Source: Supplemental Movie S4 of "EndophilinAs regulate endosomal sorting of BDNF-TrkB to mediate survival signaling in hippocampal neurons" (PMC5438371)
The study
The authors ask whether EndophilinAs, membrane-bending proteins known from endocytosis at the plasma membrane, also act on endosomes that handle the receptor TrkB after it is activated by its ligand BDNF. They use neurons and mouse embryonic fibroblasts (MEFs), including cells lacking all three EndophilinAs.

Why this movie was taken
It is the BDNF-treated member of a pair; Movie S3 is the untreated one. Cultured MEFs from EndophilinA triple-knockout mice were co-transfected with EndophilinA2-GFP (green) and Lamp1-RFP (red, late endosomes/lysosomes); yellow or orange means overlap of the two colours. Cells were stimulated with BDNF (100 ng/ml) for 30 min, then filmed live by TIRF microscopy (100x objective), which images close to the coverslip. Single merged panel, 35 frames. The supplement gives 5 s per frame, but the methods say 10 s intervals over 5 min, so the timing is uncertain. No clock or scale bar is visible.

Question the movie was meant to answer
In BDNF-treated cells, where is the EndophilinA2 signal relative to Lamp1-labelled compartments, and how do the two signals behave over time?

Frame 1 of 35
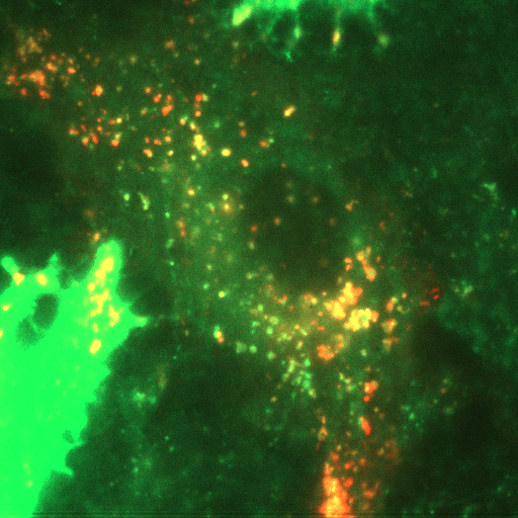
These fibroblasts lack their own EndophilinAs, so the tagged EndophilinA2 is the only family member available to them. In other work, its N-BAR domain senses and bends membrane while its SH3 domain recruits dynamin and synaptojanin, helping endocytic carriers form, pinch off and uncoat. Receptor cargo then passes through early endosomes to Lamp1-bearing late endosomes and lysosomes, where it can be degraded. The experiment asks whether EndophilinA2 also sits on these later compartments after 30 min of BDNF, and whether the two stay together as they move.

Already in this first frame, the moderately expressing central cell holds EndophilinA2 in several pools: a diffuse, probably cytosolic one, small puncta without evident Lamp1, and puncta coinciding with Lamp1. Overlap is strongest in the clustered compartments beside the nucleus, which shows as a dark oval, whereas many Lamp1 organelles in the cell's two outer extensions carry little EndophilinA2. The Lamp1 population is therefore mixed, perhaps reflecting different stages of maturation. The neighbour at the left expresses so much EndophilinA2 that its cytosol saturates, so overlap there cannot show recruitment. One frame also cannot separate membrane binding from close apposition, or attribute the pattern to BDNF; shared movement would strengthen the case for association.

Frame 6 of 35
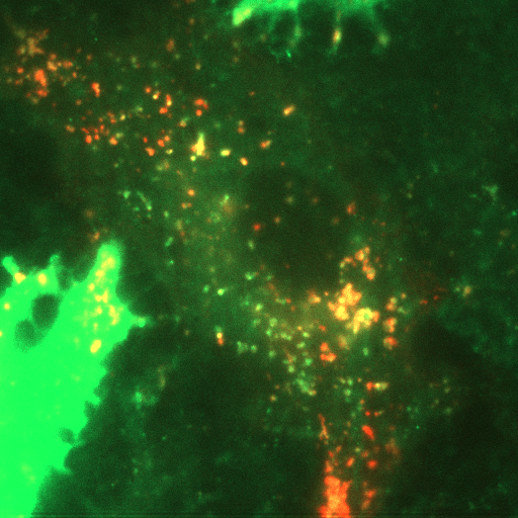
EndophilinA2 stays with one set of Lamp1 compartments while others meet or part. Above the nucleus, an elongated doubly labelled organelle moves into the bright group and by frame 4 is continuous with it, leaving an EndophilinA2-rich tip that points away from the group. This fits docking or fusion, though overlap within the resolution limit would look the same. The cluster beside the nucleus keeps its strong overlap and its place, although one of its lower compartments starts to send out an elongated limb. Persistence through this argues against chance crossings, although individual molecules could still be exchanging.

Left of the perinuclear cluster, two touching Lamp1 organelles, one rich in EndophilinA2 and one poor in it, travel with a third, Lamp1-poor EndophilinA2 spot. Toward the lower extension, an EndophilinA2-bearing structure comes to lie beside a Lamp1-rich organelle, and another Lamp1 organelle loses the EndophilinA2 spot at one end by the latest frame. These could be contacts between distinct endosomes or EndophilinA2-enriched domains; any delay between channels could offset moving organelles. The Lamp1 organelles in both extensions shuffle locally and remain EndophilinA2-poor.

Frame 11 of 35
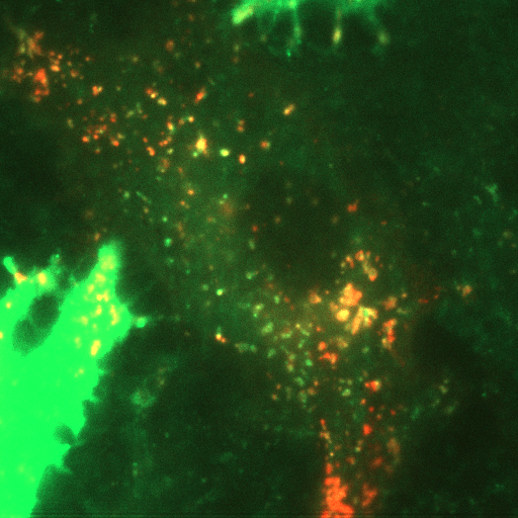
EndophilinA2 keeps its association with the perinuclear Lamp1 compartments even as those compartments change shape. In the lower part of the cluster, one doubly labelled body rounds up and becomes distinct from the mass above it by about frame 8, while the compartment beside it holds a limb that lengthens downward; all carry both markers. Signals that survive such remodelling fit membrane association better than chance overlap, but they do not show that EndophilinA2 drives it; motors or crowding could also move these organelles, and separation of abutting organelles would look much like fission.

The pair left of the cluster swings from an upright to an oblique alignment. Its members draw apart at frame 9 and are together again by frame 11, so any link between them is loose or elastic, while the Lamp1-poor EndophilinA2 spot beside them shrinks. At the lower extension, the EndophilinA2-bearing structure draws in against its Lamp1-rich partner until they partly overlap, compatible with docking or with one passing over the other. Many EndophilinA2 puncta left of the cluster still lack clear Lamp1, and most Lamp1 organelles in the extensions remain EndophilinA2-poor, so association stays selective, without visible wholesale recruitment.

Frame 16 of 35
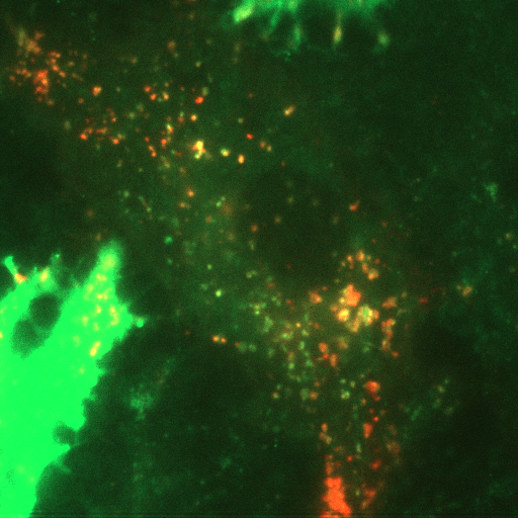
EndophilinA2 stays on the main Lamp1 compartments while weaker pairings loosen, so the stable association and the transient contacts now separate more clearly. In the lower perinuclear cluster, the elongated limb draws in late in this interval, while the compartment it belongs to keeps the EndophilinA2-rich centre it already had, with Lamp1-rich material around it. That arrangement suggests subdomains or tightly packed neighbouring organelles, which these images cannot tell apart. Above the nucleus, the bright group rearranges so that a small EndophilinA2 spot below it becomes continuous with it, compatible with docking as well as fusion.

The pair left of the cluster rotates again and draws slightly apart. Its doubly labelled member loses about a third of its EndophilinA2 signal while its Lamp1 falls less, and the Lamp1-poor EndophilinA2 spot that accompanied the pair fades away by frame 16. In the lower extension, the EndophilinA2 overlap on the Lamp1-rich organelle also fades, weakening the docking reading. EndophilinA2 may have dissociated in all three places, though depth shifts in TIRF could also change the balance. The extensions' Lamp1 organelles remain mostly EndophilinA2-poor.

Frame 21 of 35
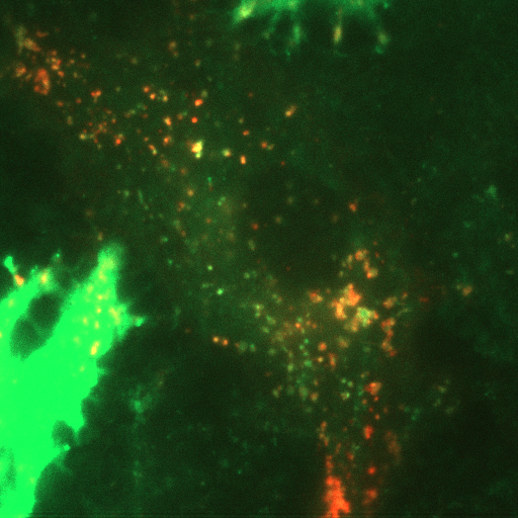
EndophilinA2 remains on the perinuclear Lamp1 compartments as they rearrange once more. A small doubly labelled body in the cluster lines up against the large Lamp1-rich one, so they now look like a single elongated structure, while the EndophilinA2-rich compartment beside them keeps its place. Tethering, fusion or simple crowding could each produce this. The doubly labelled group above the nucleus also persists, in a more compact form, so its EndophilinA2 is not just passing by.

A small Lamp1 organelle nearby behaves differently: doubly labelled up to frame 17, it loses most of its EndophilinA2 by frame 18 and stays Lamp1-dominated to frame 21. Its Lamp1 keeps its brightness, so a move in depth is unlikely and EndophilinA2 probably came off, unless a look-alike organelle took its place.

The gap between the two Lamp1 organelles left of the cluster widens, which argues against a firm link; a loose tether or a shared track remains possible. In the outer extensions, Lamp1 organelles keep shuffling over short distances, and one group in the upper extension looks ring-like, either an enlarged endosome or a circle of neighbours. Association remains selective, with no visible new wave of recruitment.

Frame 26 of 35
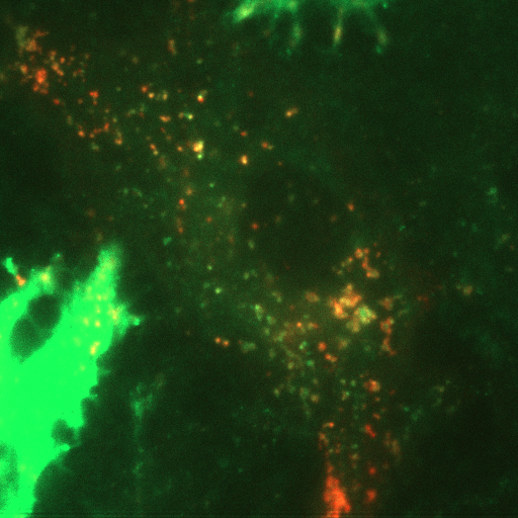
EndophilinA2 keeps its stable pool on the perinuclear Lamp1 compartments, which barely move, while smaller endosomes show it coming and going. Just above the nucleus, a strongly doubly labelled organelle sets off at frame 22 toward a Lamp1-rich neighbour as an elongated Lamp1 signal, and at that step its EndophilinA2 falls by about 70% while its Lamp1 falls far less. It then merges with the neighbour, whose EndophilinA2 rises only modestly, into one spot by frame 26. EndophilinA2 was probably released, or left with a small carrier, as the organelle began to move; the meeting is a good candidate for docking or fusion, although overlap within the resolution limit would look the same.

Nearby, the Lamp1 organelle that had lost EndophilinA2 shows a bright EndophilinA2 signal again at frame 22, first beside it and from frame 23 on top of it. This fits renewed recruitment, or an EndophilinA2-rich carrier docking there.

Farther left, a thin EndophilinA2-positive, Lamp1-poor filament bends and breaks into fainter pieces, possibly a membrane tubule remodelling. The gap in the pair left of the cluster narrows again, restoring some support for a loose tether. The ring-like Lamp1 group in the upper extension becomes compact and irregular, which makes a circle of separate neighbours more likely than one enlarged endosome.

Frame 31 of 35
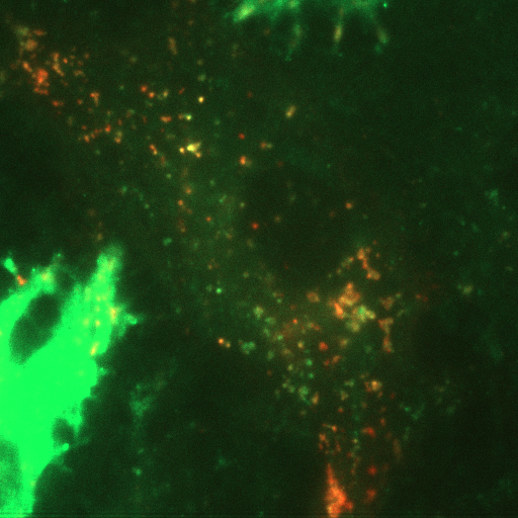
EndophilinA2 still holds on its established Lamp1 compartments, while smaller organelles show which contacts last. The perinuclear cluster keeps both markers and its position. Above the nucleus, the bright doubly labelled group spreads from a compact body into a branched one reaching toward a small Lamp1 organelle. Its overlap survives this too, which fits membrane association, although several tightly packed endosomes would look the same. Farther out, an EndophilinA2-rich spot and the Lamp1 organelle beside it become one compact doubly labelled spot early on and stay that way, consistent with docking or fusion.

The earlier fusion candidate looks weaker, because what is probably the same organelle now appears as a Lamp1-rich body beside a fainter one. The pair left of the cluster shifts slightly toward it while staying adjacent, favouring a tether or shared track, although one member dims.

In the saturated neighbour, two EndophilinA2-excluding compartments, probably vacuoles, stay divided by a partition that is fainter in the last frame but still detectable, so they have not fused.

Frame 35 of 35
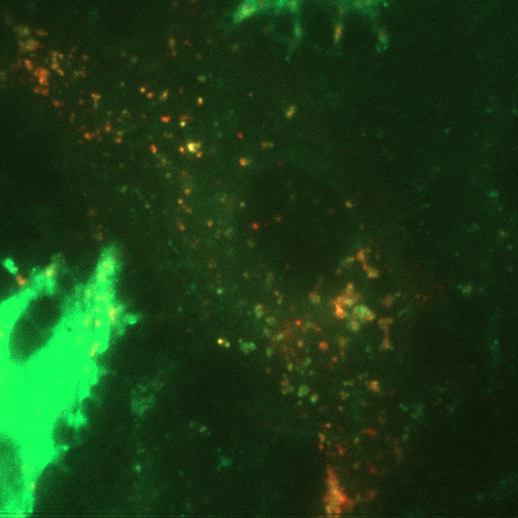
EndophilinA2 ends the movie as it began, on a selective set of Lamp1 compartments. The perinuclear cluster holds both markers in place, its EndophilinA2-rich part still flanked by Lamp1-rich material, and the bright group above the nucleus stays branched without losing overlap.

Smaller organelles keep changing partners. Near that group, an EndophilinA2-rich organelle, itself carrying Lamp1, that lay end to end with another Lamp1 organelle moves off below a Lamp1 signal in the last frame, so their contact was rearranged rather than sealed by fusion. In the pair left of the cluster, both members gain more than half again in EndophilinA2 signal while their Lamp1 hardly changes. A shift in depth should have moved both markers, so recruitment is the likelier reading. Lamp1 organelles in the extensions carry less EndophilinA2 than those in the cluster.

In the saturated neighbour the partition still separates the two excluding compartments.

Overall, the movie supports lasting EndophilinA2 association with some late endosomes/lysosomes. It cannot attribute that association to BDNF, since the untreated movie also shows EndophilinA2 on Lamp1 compartments.

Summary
EndophilinA2 binds and bends membrane. In these fibroblasts, which lack their own EndophilinAs, the tagged protein is spread between cytosol, Lamp1-poor puncta and a subset of Lamp1-bearing late endosomes/lysosomes. From frame 1, already about 30 min into BDNF, overlap is strong in the cluster beside the nucleus and a bright group above it. Both stay doubly labelled through frame 35 (about 170 s at 5 s per frame, or 340 s at 10 s) while they change shape, as when an elongated organelle joins the bright group by frame 4 (15 or 30 s) and a body in the cluster rounds up by frame 8 (35 or 70 s). Smaller organelles pair, rotate and exchange neighbours, and some lose or regain EndophilinA2 while keeping Lamp1. The two Lamp1 organelles left of the cluster stay near each other, although the gap between them opens and closes; their EndophilinA2 falls by frame 16 and rises again in frames 31–35. Lamp1 organelles in the extensions carry less EndophilinA2 throughout. Both signals in the cluster fade to about 40–50% of their start, largely through bleaching, so slow losses need not mean dissociation.

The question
EndophilinA2 lies on or tightly against a selective set of Lamp1 compartments, mainly beside and above the nucleus. Across the central cell its signal at Lamp1 organelles is about four to five times that at positions shifted away from them, from first frame to last, so chance crossing is not the explanation. Persistent overlap through remodelling (frames 1, 11, 21, 26 and 35) points the same way, whereas smaller contacts are variable. Bleed-through is unlikely to produce the overlap, because the neighbour's saturated EndophilinA2 hardly registers as Lamp1, and the reddest, most Lamp1-dominated organelles show little EndophilinA2. The images do not resolve membrane binding from close apposition, or docking from fusion, and TIRF samples only compartments near the coverslip. TrkB is not labelled and no pre-BDNF frame is shown. The untreated Movie S3 also has EndophilinA2 on Lamp1 compartments above the shifted control, so overlap alone is not evidence of a BDNF effect; that needs measurements across many cells.

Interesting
1. Lamp1 organelles in the two extensions carry about half to three quarters as much EndophilinA2 per Lamp1 signal as those in the perinuclear cluster (frames 1–35). They are not empty, and those between the cluster and the lower extension are nearer to the cluster, so this is a difference between regions rather than a smooth gradient. Perinuclear lysosomes are reported to be more acidic and less mobile than peripheral ones [PMC12864862], so position could track maturation. I am fairly confident of the pattern in this one cell, not of its cause. Imaging Rab7 and a pH sensor, and repositioning lysosomes through Arl8, would test it.

2. EndophilinA2 can leave and return to a Lamp1 organelle within one frame interval. Above the nucleus, one organelle loses most of its EndophilinA2 between frames 17 and 18 and shows it again at frame 22, and another loses about 70% between frames 21 and 22 as it starts to move. Lamp1 stays bright or falls much less, which argues against a depth shift. Confidence is moderate, because a look-alike organelle could have replaced the first one. Faster simultaneous two-colour imaging, with dynamin or a phosphoinositide probe, would show whether this is recruitment and uncoating. By contrast, the apparent growth of dark compartments in the saturated neighbour is mostly bleaching bringing hidden pixels back into range; corrected for that, their area changes little, and the partition between them persists.

3. A doubly labelled body stays in a thin protrusion of the upper cell (frames 1–35). It could be a trapped late endosome or a migrasome-like swelling. Confidence is low; Tspan4 labelling and single-colour controls would test it.

